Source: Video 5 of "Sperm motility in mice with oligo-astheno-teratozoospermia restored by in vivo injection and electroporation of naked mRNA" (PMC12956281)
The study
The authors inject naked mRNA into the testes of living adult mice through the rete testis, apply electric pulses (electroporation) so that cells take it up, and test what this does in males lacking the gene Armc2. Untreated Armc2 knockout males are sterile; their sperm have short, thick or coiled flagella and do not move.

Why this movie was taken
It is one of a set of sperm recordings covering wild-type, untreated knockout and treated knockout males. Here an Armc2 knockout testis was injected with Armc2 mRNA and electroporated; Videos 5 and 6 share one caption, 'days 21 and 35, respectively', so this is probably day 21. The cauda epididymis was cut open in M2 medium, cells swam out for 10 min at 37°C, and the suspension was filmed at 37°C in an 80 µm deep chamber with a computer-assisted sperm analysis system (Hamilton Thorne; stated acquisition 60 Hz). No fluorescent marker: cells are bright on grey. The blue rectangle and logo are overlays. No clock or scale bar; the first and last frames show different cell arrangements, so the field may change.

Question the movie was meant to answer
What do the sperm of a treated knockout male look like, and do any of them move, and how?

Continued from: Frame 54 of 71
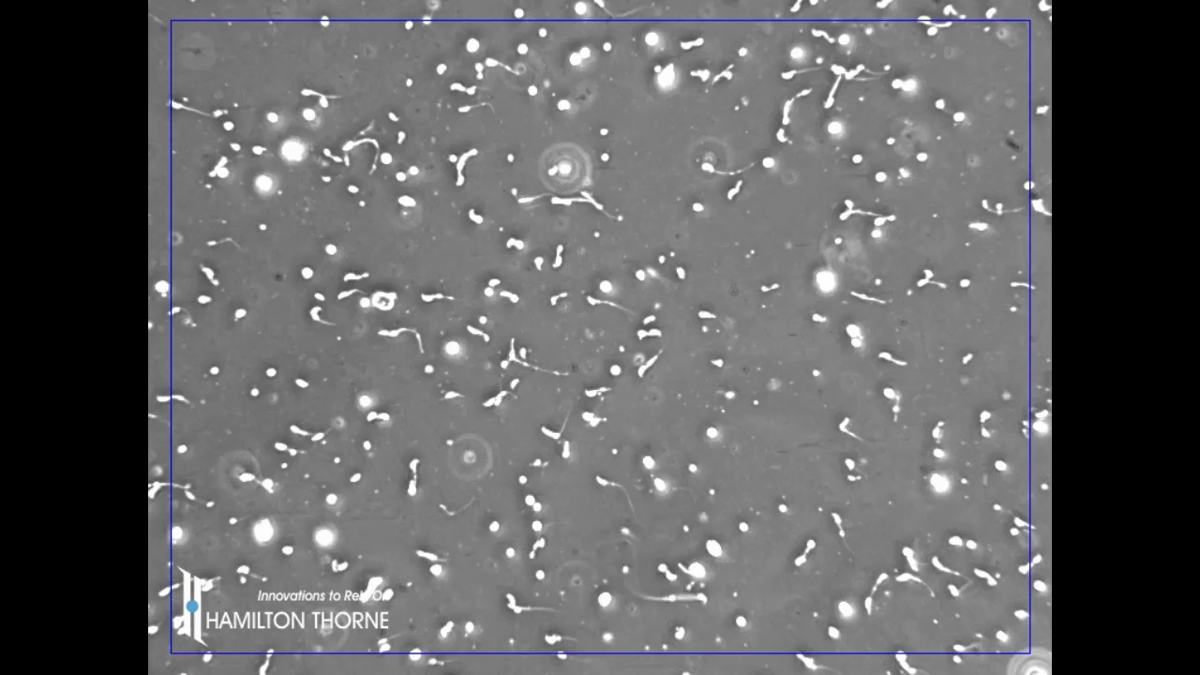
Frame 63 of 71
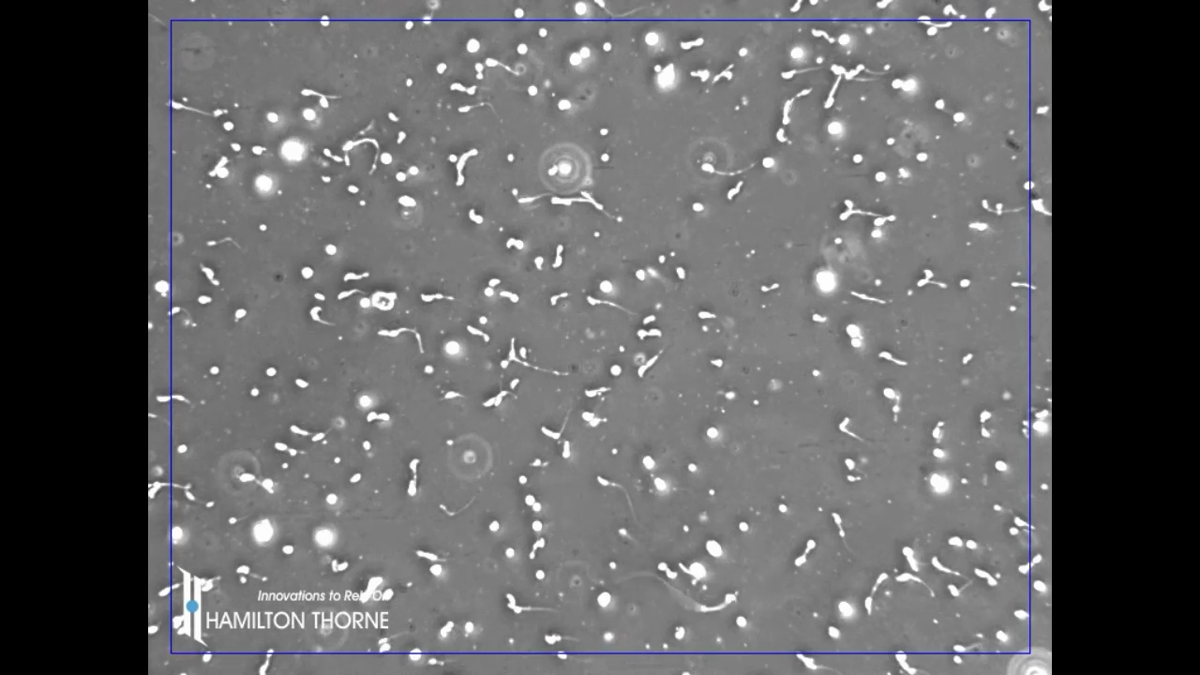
The long-tailed sperm of this fourth field is a fully active swimmer. It advances head first by nearly a fifth of its length in nine frames, at least as fast as the first swimmer, and its thin outer tail sweeps in and out of focus as the flagellum moves, so the stroke is not confined to one plane.

Its midpiece alternately levels and slants, and the tail bends to both sides, from nearly straight to an upward arch and then an S-curve with a trough behind the head. So opposing sets of dyneins are probably taking turns, as in the first cell and unlike the one-sided second and third. A bright knot about a fifth of the way down the tail travels with it at a constant distance behind the head, as one does in the first swimmer. It is probably a retained cytoplasmic droplet at the end of the midpiece, which would mean that the midpiece and the rest of the tail are laid out normally.

Neighbouring short-tailed sperm stay put, as does one with a slender, moderately long tail, so flow is not responsible and some extension alone does not ensure beating.

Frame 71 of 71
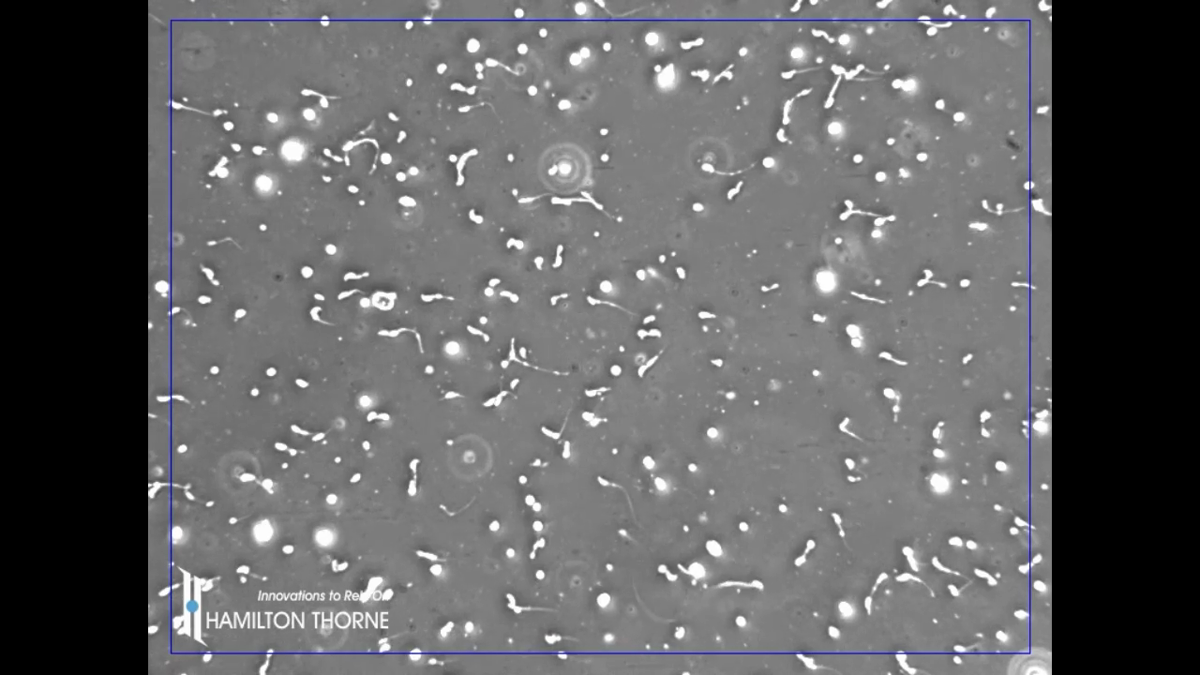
The last swimmer keeps driving itself along a nearly straight path, gaining about a fifth of its length in eight frames. If these are consecutive 60 Hz frames and its tail is of normal length, that is around 150 µm per second or slightly more, faster than the first swimmer.

Its midpiece slants to one side of the path about every three frames and swings back between, implying a beat near 20 per second. While the midpiece levels, the faint outer tail is still strongly curved, so different parts of the axoneme are at different phases of the stroke, as expected if bends travel tipward. The bright knot keeps the same distance behind the head through stroke after stroke, so it belongs to the cell, probably a droplet at the end of the midpiece.

Surrounding stubby sperm remain still. Across the four fields, long tails are rare, and of the four followed, two swim and two bend to one side with almost no progress. Rescue therefore looks graded, probably with the ARMC2 each spermatid made, though selected fields cannot give its frequency.

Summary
A sperm swims when dyneins slide the microtubule doublets of its flagellum, with spokes and central pair coordinating that sliding into travelling bends. In Chlamydomonas, ARMC2 loads radial spokes for transport into the growing axoneme (PMC8789290); mouse sperm without it are reported to lack the central pair (PMC13246696). Injected mRNA would therefore have to act while spermatids build their tails, probably around injection for these cells.

The movie joins four fields, each about 0.3 s if frames are consecutive at 60 Hz. In all four, most sperm keep short, thick or bent tails and stay still among many round bodies. In frames 1–18, one long-tailed sperm bends to both sides about every four frames and swims head first. In frames 19–36, a second arches to one side in quick bouts, then almost stops, and barely advances. In frames 37–53, a third beats quickly but shallowly on one side, every two to three frames, and only creeps forward. In frames 54–71, a fourth swims nearly straight, bending to both sides, faster than the first. Still neighbours argue against flow.

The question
The movie answers it partly. It clearly shows that some sperm from the treated knockout move: one swims progressively in frames 1–18 and another in frames 54–71, both with long tails bent alternately to each side. Two more long-tailed sperm bend with almost no progress (frames 19–36 and 37–53). Most sperm still look mutant and immobile in every field.

It cannot give the rescued fraction, because fields may have been chosen, or show ARMC2 protein. Attributing motility to the mRNA relies on untreated knockout sperm not moving; in the study's own untreated-knockout recording, two equally short fields, no cell visibly moves. Clips of about 0.3 s cannot show sustained swimming, and nothing here tests fertilisation.

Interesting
1. The second and third long-tailed sperm bend mainly to one side, though each bend can form within a frame. Their axonemes may have enough dynein activity but an incomplete central pair or too few spokes for full switching. Drag on the outer tail is possible, but both outer tails shift, so firm sticking is unlikely. I am fairly sure of the asymmetry, unsure of its cause. The third cell's rhythm is close to what the frame rate can resolve. Faster imaging of free cells, then cryo-electron tomography of central pair and spokes, would test this.

2. Every beating cell followed has a long tail, whereas a slender, moderately long tail in the last field stays still. Motility may need near-complete assembly, but four cells are few, and that still cell may be dead. Measuring tail length, beating and viability in many sperm, with a tagged ARMC2, would test for a dose threshold.

3. Round bodies abound in every field. They could be shed germ cells, residual cytoplasm or detached heads, implying continued germ-cell loss; their presence is certain, their identity is not. DNA, acrosome and germ-cell markers, compared with untreated knockout and sham-electroporated testes, would separate mutation from procedure.

